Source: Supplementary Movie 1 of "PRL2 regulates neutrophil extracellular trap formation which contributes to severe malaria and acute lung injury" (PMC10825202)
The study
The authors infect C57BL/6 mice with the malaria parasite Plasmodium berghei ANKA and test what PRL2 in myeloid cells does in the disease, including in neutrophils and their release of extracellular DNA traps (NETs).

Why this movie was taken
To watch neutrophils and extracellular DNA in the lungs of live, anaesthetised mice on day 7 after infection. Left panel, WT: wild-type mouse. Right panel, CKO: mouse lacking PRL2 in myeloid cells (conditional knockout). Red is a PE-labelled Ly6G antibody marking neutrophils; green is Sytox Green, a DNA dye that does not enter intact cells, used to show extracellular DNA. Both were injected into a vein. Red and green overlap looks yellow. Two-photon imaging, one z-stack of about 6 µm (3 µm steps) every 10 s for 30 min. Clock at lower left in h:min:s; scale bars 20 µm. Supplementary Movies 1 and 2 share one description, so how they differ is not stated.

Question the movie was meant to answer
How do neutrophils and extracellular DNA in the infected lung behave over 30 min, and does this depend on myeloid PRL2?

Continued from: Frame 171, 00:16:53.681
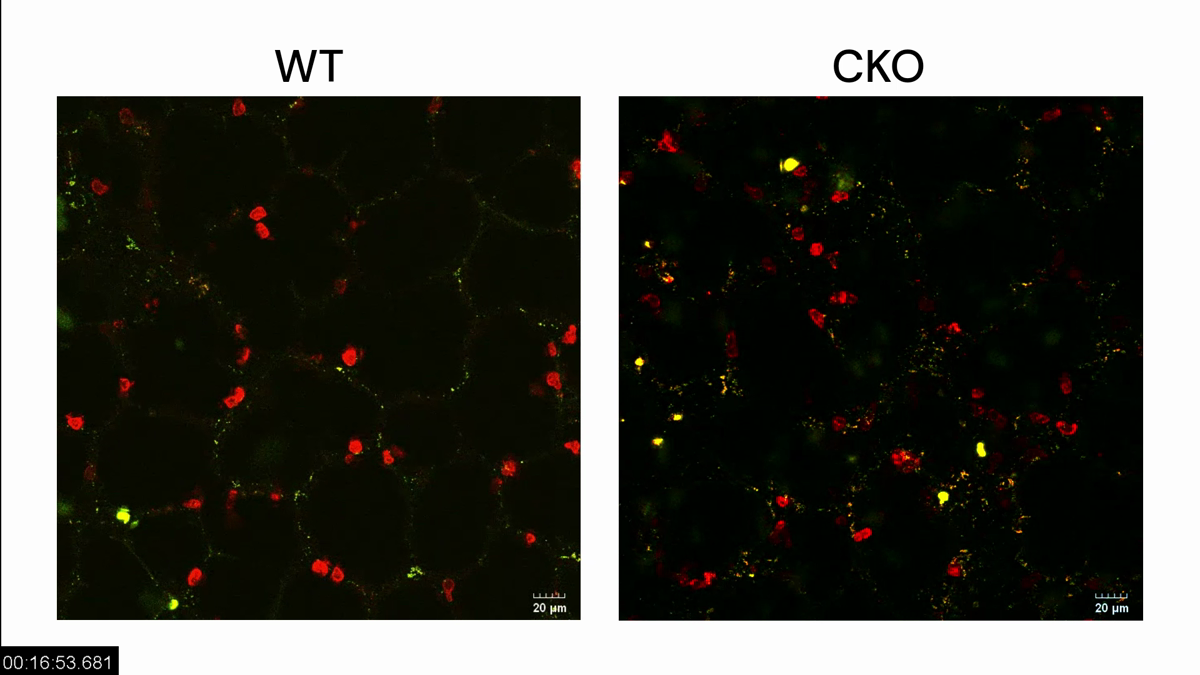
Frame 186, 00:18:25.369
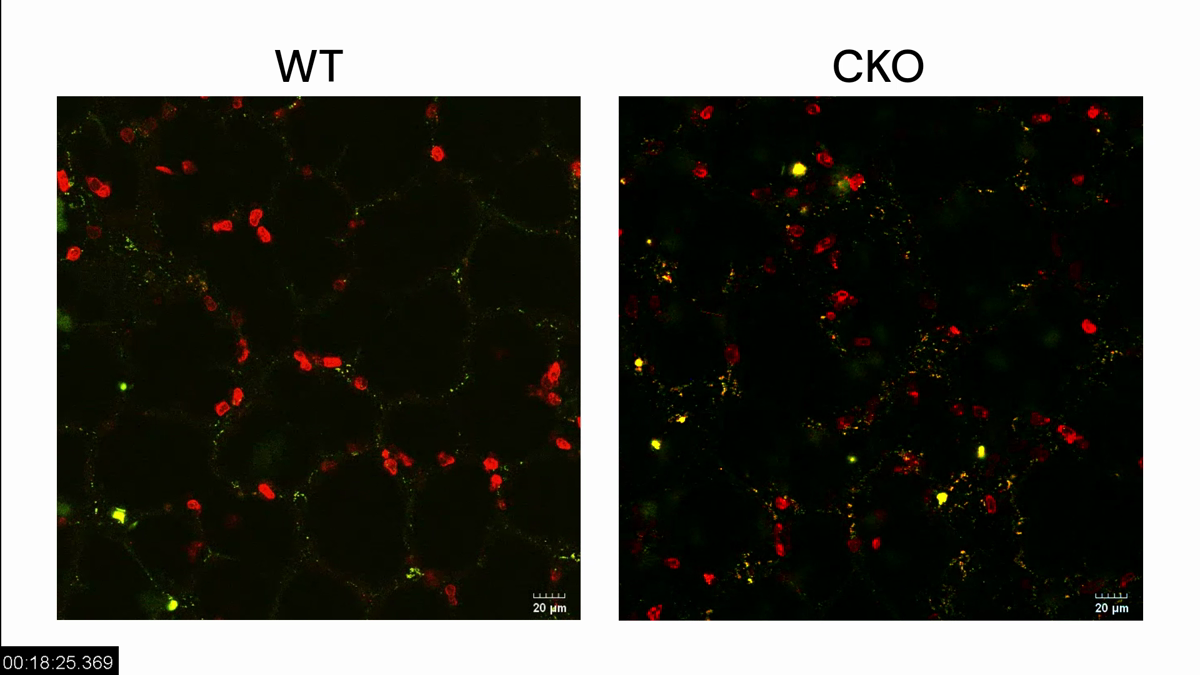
Wild-type neutrophils are refilling the capillary bed, and newcomers stop close to cells already held, as expected if one arrested cell narrows or blocks a segment. The long-held neutrophil above the central alveolus stretches along its septum and is joined by another at the end, while a third lodges a little further along. A short file forms toward the junction and shortens within tens of seconds. The pair on the lower septum leaves. Another neutrophil rests beside the same cluster of Sytox-positive specks for over a minute, then goes without visible dye uptake, again arguing against lasting capture.

Late on, a compact spot with strong Sytox but little Ly6G appears where a wild-type neutrophil sat about a minute and a half earlier, with nothing visible in between. That gap favours a DNA particle brought by blood over a cell dying in place. A similar faint spot brightens in the knockout, so this is not unique to wild type.

The knockout neutrophil against the granular body is joined by a second at about 17:54, and by the end the first is leaving while the second keeps its place. The large double-positive bodies remain, one shifting slightly, while neutrophils keep exchanging. Neither lung shows spreading DNA.

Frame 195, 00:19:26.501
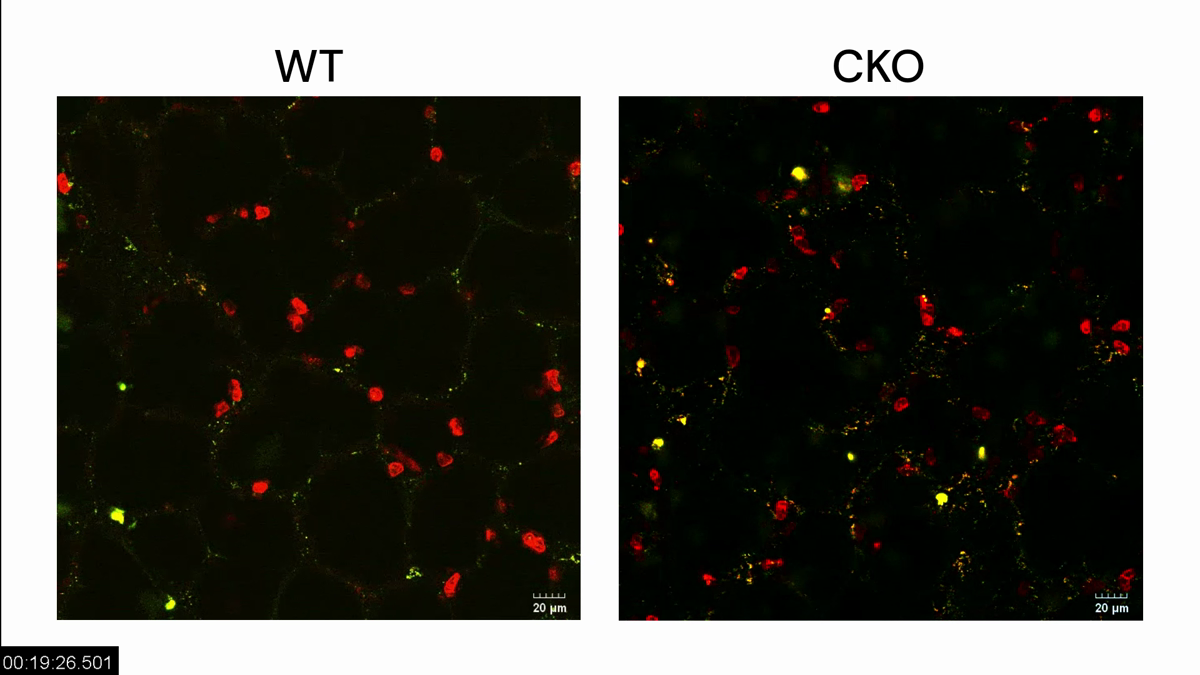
Wild-type neutrophils release from one of their longest-held positions, and the capillary segment reopens stepwise rather than in one flush. Above the central alveolus, the downstream cell moves first, advancing about 15 µm to the junction and stopping there. The pair behind it stretches along the septum before one cell leaves, then the other, so that long arrest was also reversible. Deformation followed by escape fits a mechanical hold, though changing adhesion could contribute. Nearby septa refill, with a pair packing together above the vacated site. Toward the lower edge, a file shifts along its wall and compacts into a held cluster. Another neutrophil briefly touches the Sytox-positive speck cluster and leaves.

The wild type's compact Sytox spot and its knockout counterpart stay compact and stationary, so neither looks like an expanding NET. In the knockout, a small double-positive body appears late beside a neutrophil; delivery by blood or permeabilization are both possible. Neutrophils also gather in small groups there, while the large bodies hold. Neither lung shows spreading DNA.

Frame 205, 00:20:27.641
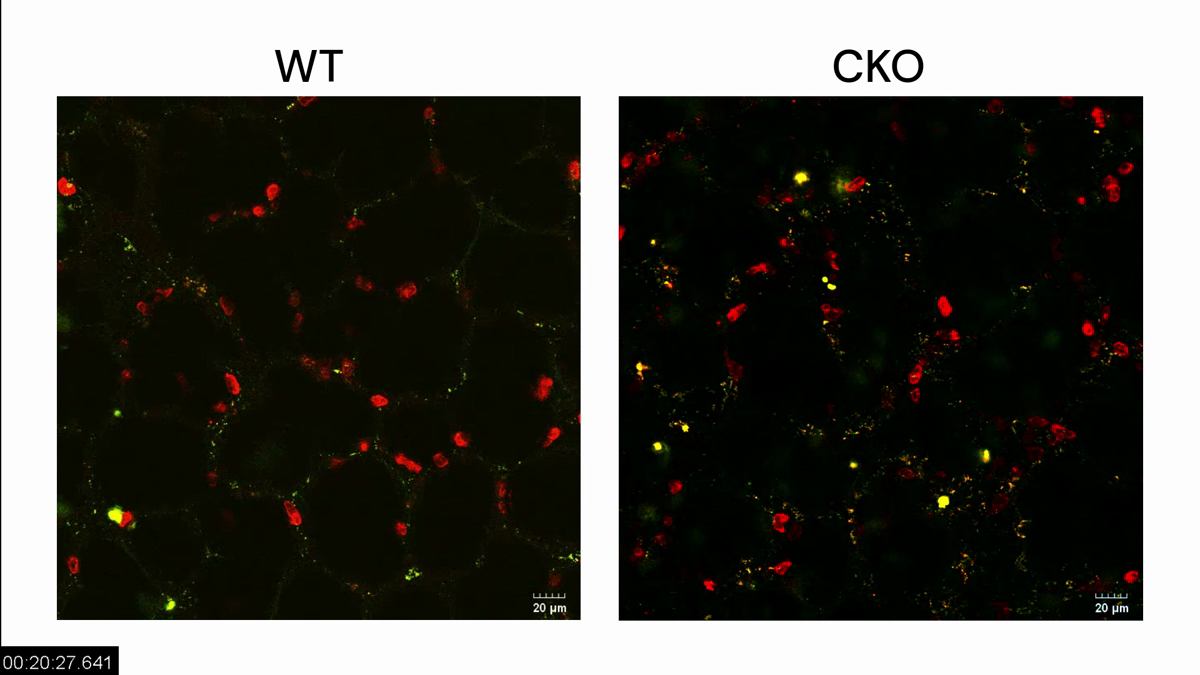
Wild-type neutrophils show here how a blockage resolves: one cell peels away while its neighbour stays held. Two cells pack together at the lower alveolar junction, then one separates and travels about 35 µm down the adjoining septum in steps over the next 30 s or so. That is faster than typical neutrophil crawling and slower than free capillary flow, so it is probably being squeezed along by blood. The pair above the central alveolus stretches and leaves within about 20 s, while the central junction cell keeps holding and elongates only at the end. A neutrophil also settles against the large double-positive body late on.

The wild type's compact Sytox spot, which I called stationary, now dims and appears about 16 µm away. If it is the same object, it is a loose DNA-bearing particle rather than an anchored NET. In the knockout, the small double-positive body leaves its neutrophil, moves about 13 µm, stops and becomes two-lobed, which favours blood-borne debris over permeabilization of that cell. Neither lung shows spreading DNA.

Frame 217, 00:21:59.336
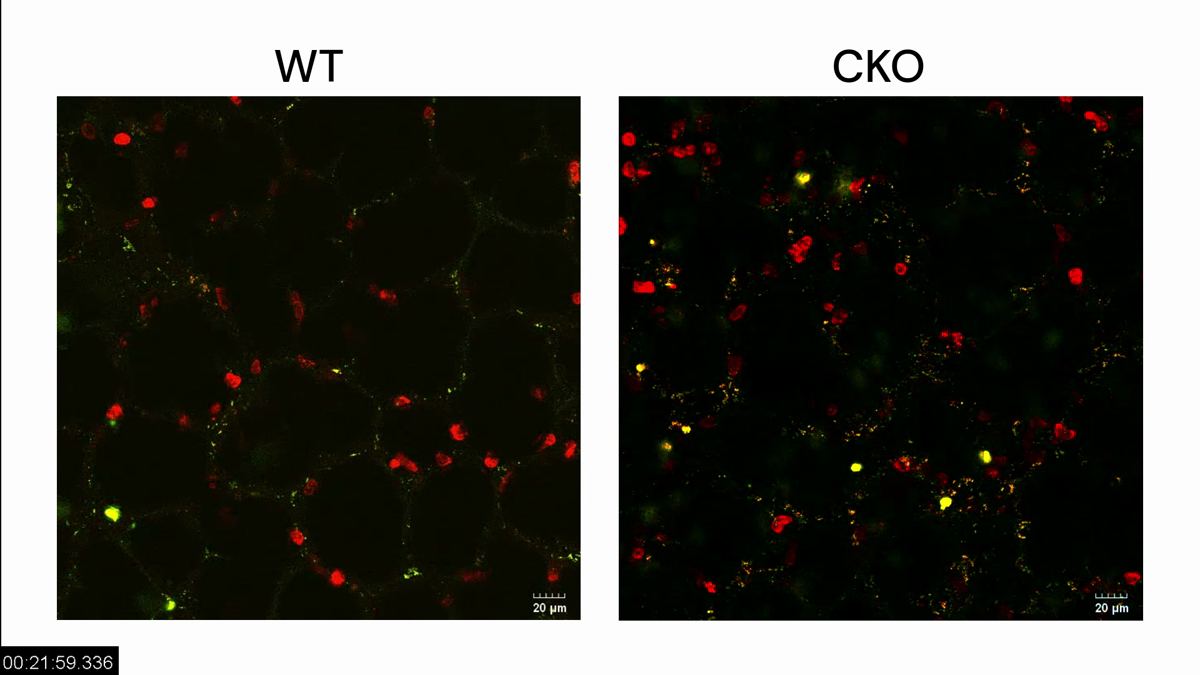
Wild-type neutrophils reuse the same capillary stops, which strengthens the case that the site, more than the individual cell, sets where they arrest. Beside the lower alveolar junction, one cell leaves by about 21:20 and another occupies the same spot within roughly 20 s, while the adjacent packed pair holds throughout. The elongated central junction cell advances about 15 µm along the wall and compacts, again fitting squeezing under pressure, though exchange with another cell is possible. On the septum just upstream of it, Ly6G briefly appears as thin slivers, probably cells swept past during the scan, so flow continues beside arrested cells.

The neutrophil against the large wild-type double-positive body leaves within about 20 s. Another docks against the compact Sytox particle by about 20:58 and stays for the rest of the interval without visible dye uptake. From about 21:45 cell and particle shift together by some 6 µm along the septum, so the cell is probably pushing the particle or adhering to it.

In the knockout, the two-lobed body merges into one spot and vanishes by about 21:28, consistent with loose debris. Another body is larger and brighter by the end; arrival or focus could explain it. Neither lung shows spreading DNA.

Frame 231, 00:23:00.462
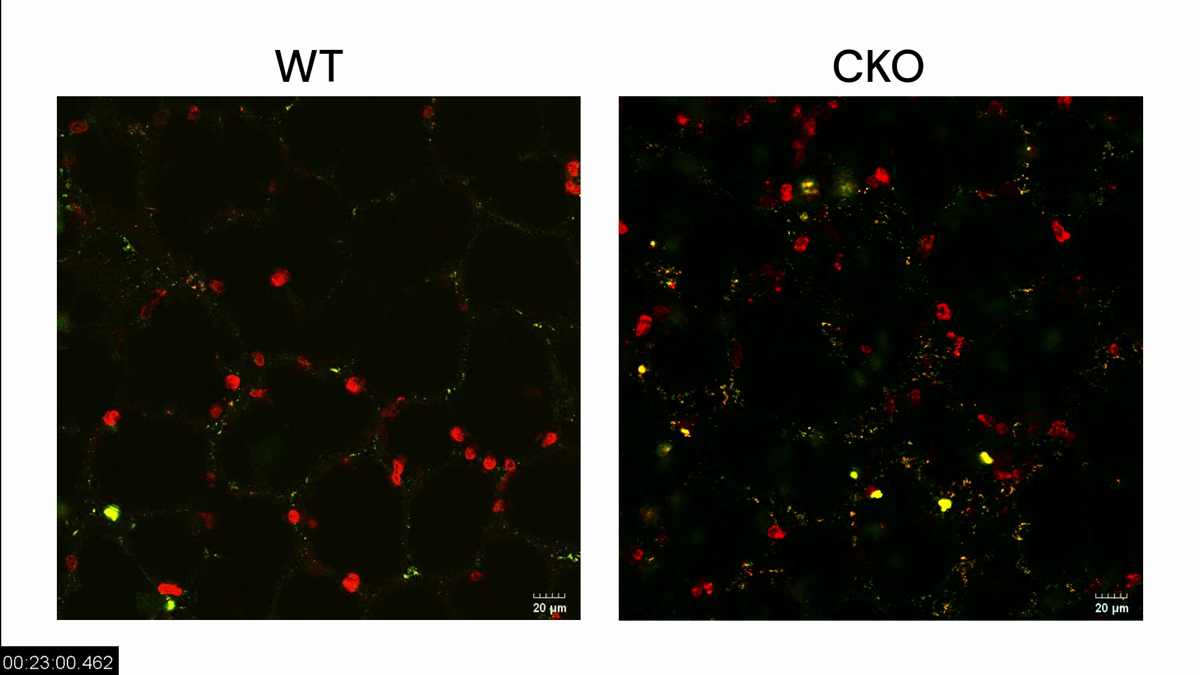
Wild-type neutrophils are again being caught at the lower alveolar junctions, where a held pair changes shape as if being squeezed around a corner. It lies along one septum at first, then reorients into the adjoining septum and stays there stretched. Just beyond it, newcomers join held cells to make a file of four or five by the end, so blockage is building there. The neutrophil already docked against the compact Sytox particle has still not left after two minutes. It edges a few micrometres further over the particle, which dims while the cell lies against it, yet the cell itself takes up no visible dye.

In the knockout, a large double-positive body becomes two-lobed, and by about 22:20 a second body sits roughly 20 µm away while the original ends smaller. This looks like a piece detaching and lodging downstream, though a passing particle is possible. Higher up, another body loses its compact core and becomes a granular, cell-sized patch. It could be a macrophage with autofluorescent or engulfed material, fragmentation, or a focus shift. Next to it, the neutrophil held against the other granular body leaves at about 22:40; neutrophils had rested there for nearly seven minutes in all. An upper neutrophil group disperses. Neither lung shows spreading DNA.

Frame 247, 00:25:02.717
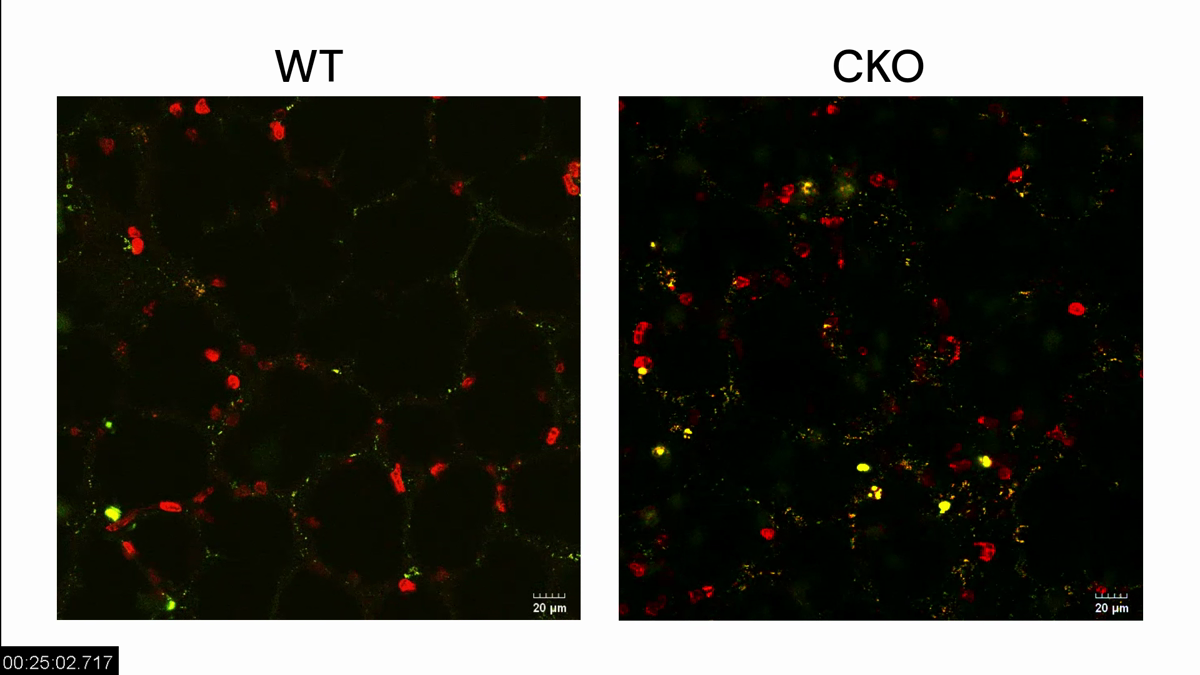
Wild-type neutrophils clear the blockage at the lower alveolar junctions. The file of four or five holds for about a minute and packs together, then largely disperses by about 24:40, leaving one cell near the stretched neutrophil at its upstream end. That neutrophil shortens and elongates without leaving, so its hold outlasts the jam, through tight fit or adhesion. Elsewhere, a long-held neutrophil departs and another lodges beside a stationary neighbour. Late on, elongated cells appear on septa around the large double-positive body, probably squeezing past.

The wild-type neutrophil docked against the compact Sytox particle slides over it for one image, overlaps it completely, and is gone by about 23:50 after nearly three minutes of contact. The particle stays behind, compact and as bright as before the contact. Because it was there before the cell and outlasts it unchanged, departure fits better than the cell dying and leaving its DNA.

In the knockout, one double-positive body breaks into several lobes and its neighbour shifts about 7 µm, favouring fragmenting debris. The granular patch stays cell-sized, modestly supporting a macrophage. A neutrophil comes to rest against another body. Neither lung shows spreading DNA.

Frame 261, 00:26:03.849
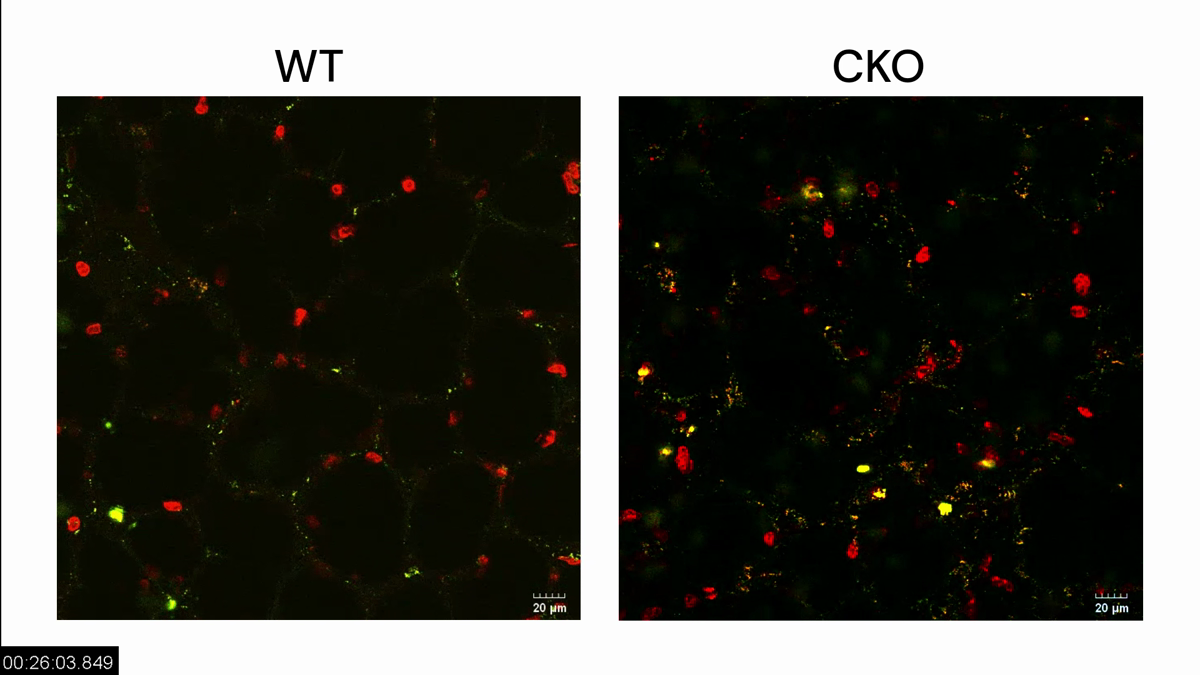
Wild-type neutrophils escape the lower alveolar junction: the stretched cell that outlasted the jam holds for about 40 s more, then is gone by about 25:50, so its arrest too was temporary. Beside the large double-positive body, one elongated neutrophil leaves and another takes the same spot within about 20 s and stays, again pointing to the site rather than the cell. A third neutrophil moves off the Sytox-positive specks in steps, about 30 µm in under a minute, and shows no visible dye uptake. A long-tailed cell appears near it for only a moment, probably drawn out by flow or pulling free of the wall, though motion during the scan could exaggerate its length. By the end, neutrophils occupy upper septa that were emptier before.

In the knockout, neutrophils leave one double-positive body and another settles beside a different pair. The lobed body looks more compact, and a neighbouring one flattens and dims; focus or fragmentation could explain both. Neither lung shows spreading DNA.

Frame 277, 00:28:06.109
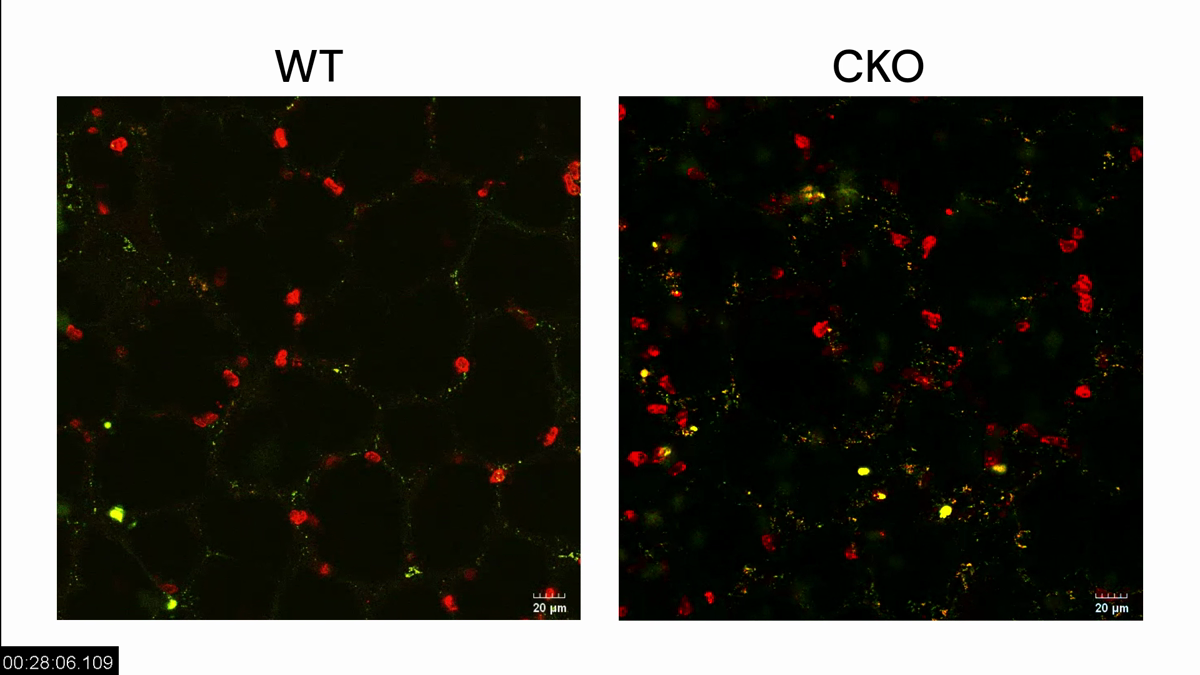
Knockout neutrophils now form and clear capillary jams much as wild-type cells do. On one septum, a neighbouring pair packs together by 26:34 and stays packed to the end. Below it, several cells briefly fill an elongated, branched stretch of vessel. Around 27:10 some of them leave, three cells pack for a moment just above, and then a single neutrophil is left holding there. This suits a local mechanical blockage releasing in steps, though adhesion could hold the lasting pair.

In the wild type, a short file builds toward the central junction by about 27:04 and holds for about a minute. The neutrophil against the large double-positive body leaves by about 27:25. Another pauses beside the lower Sytox-positive specks for about 45 s, then probably moves on about 30 µm, with no visible dye uptake. At a junction near the field's far side, one neutrophil does not stay clean: it rounds up among septal specks by about 26:50 and then holds, with several Sytox-positive dots inside its outline. Separate dots rather than a filled nucleus suggest bound or engulfed debris, or specks lying above or below the cell, more than a failed membrane.

The knockout's large bodies mostly persist, though the lobed one shrinks, through fragmentation or focus. Neither lung shows spreading DNA.

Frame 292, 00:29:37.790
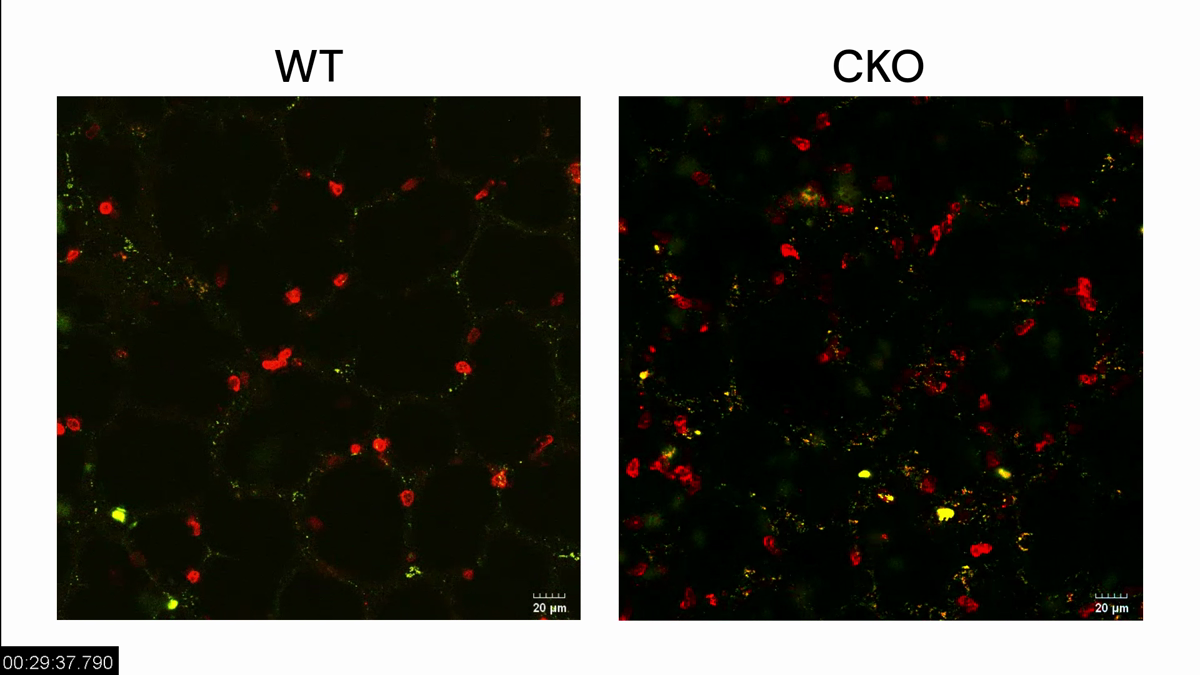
Wild-type neutrophils are still trading places at the same capillary stops as the recording nears its end. The pair above the central junction packs together, then one cell is gone and another appears about 30 µm up the adjoining septum, probably the same cell pushed on by blood. A newcomer then docks against the junction cell and stays. On the lower alveolar wall, a held cell apparently moves about 30 µm along the septum, pauses, then leaves by about 29:15, fitting squeezing between narrow segments. The neutrophil with Sytox-positive dots keeps its place and its dots.

The wild type's compact Sytox particle shifts, dims and leaves its site by 29:07, and a faint spot shows about 25 µm further along the same septum by about 29:35. That is probably the same particle moving on, which again favours loose DNA-bearing debris over an anchored NET.

In the knockout, the packed pair holds, neutrophils gather on a lower septum, and large double-positive bodies persist.

Over 30 minutes, neutrophils in both lungs stopped reversibly, and neither showed visible strand-like DNA release. Short or thin NETs could be missed, and one field per genotype cannot settle PRL2's role.

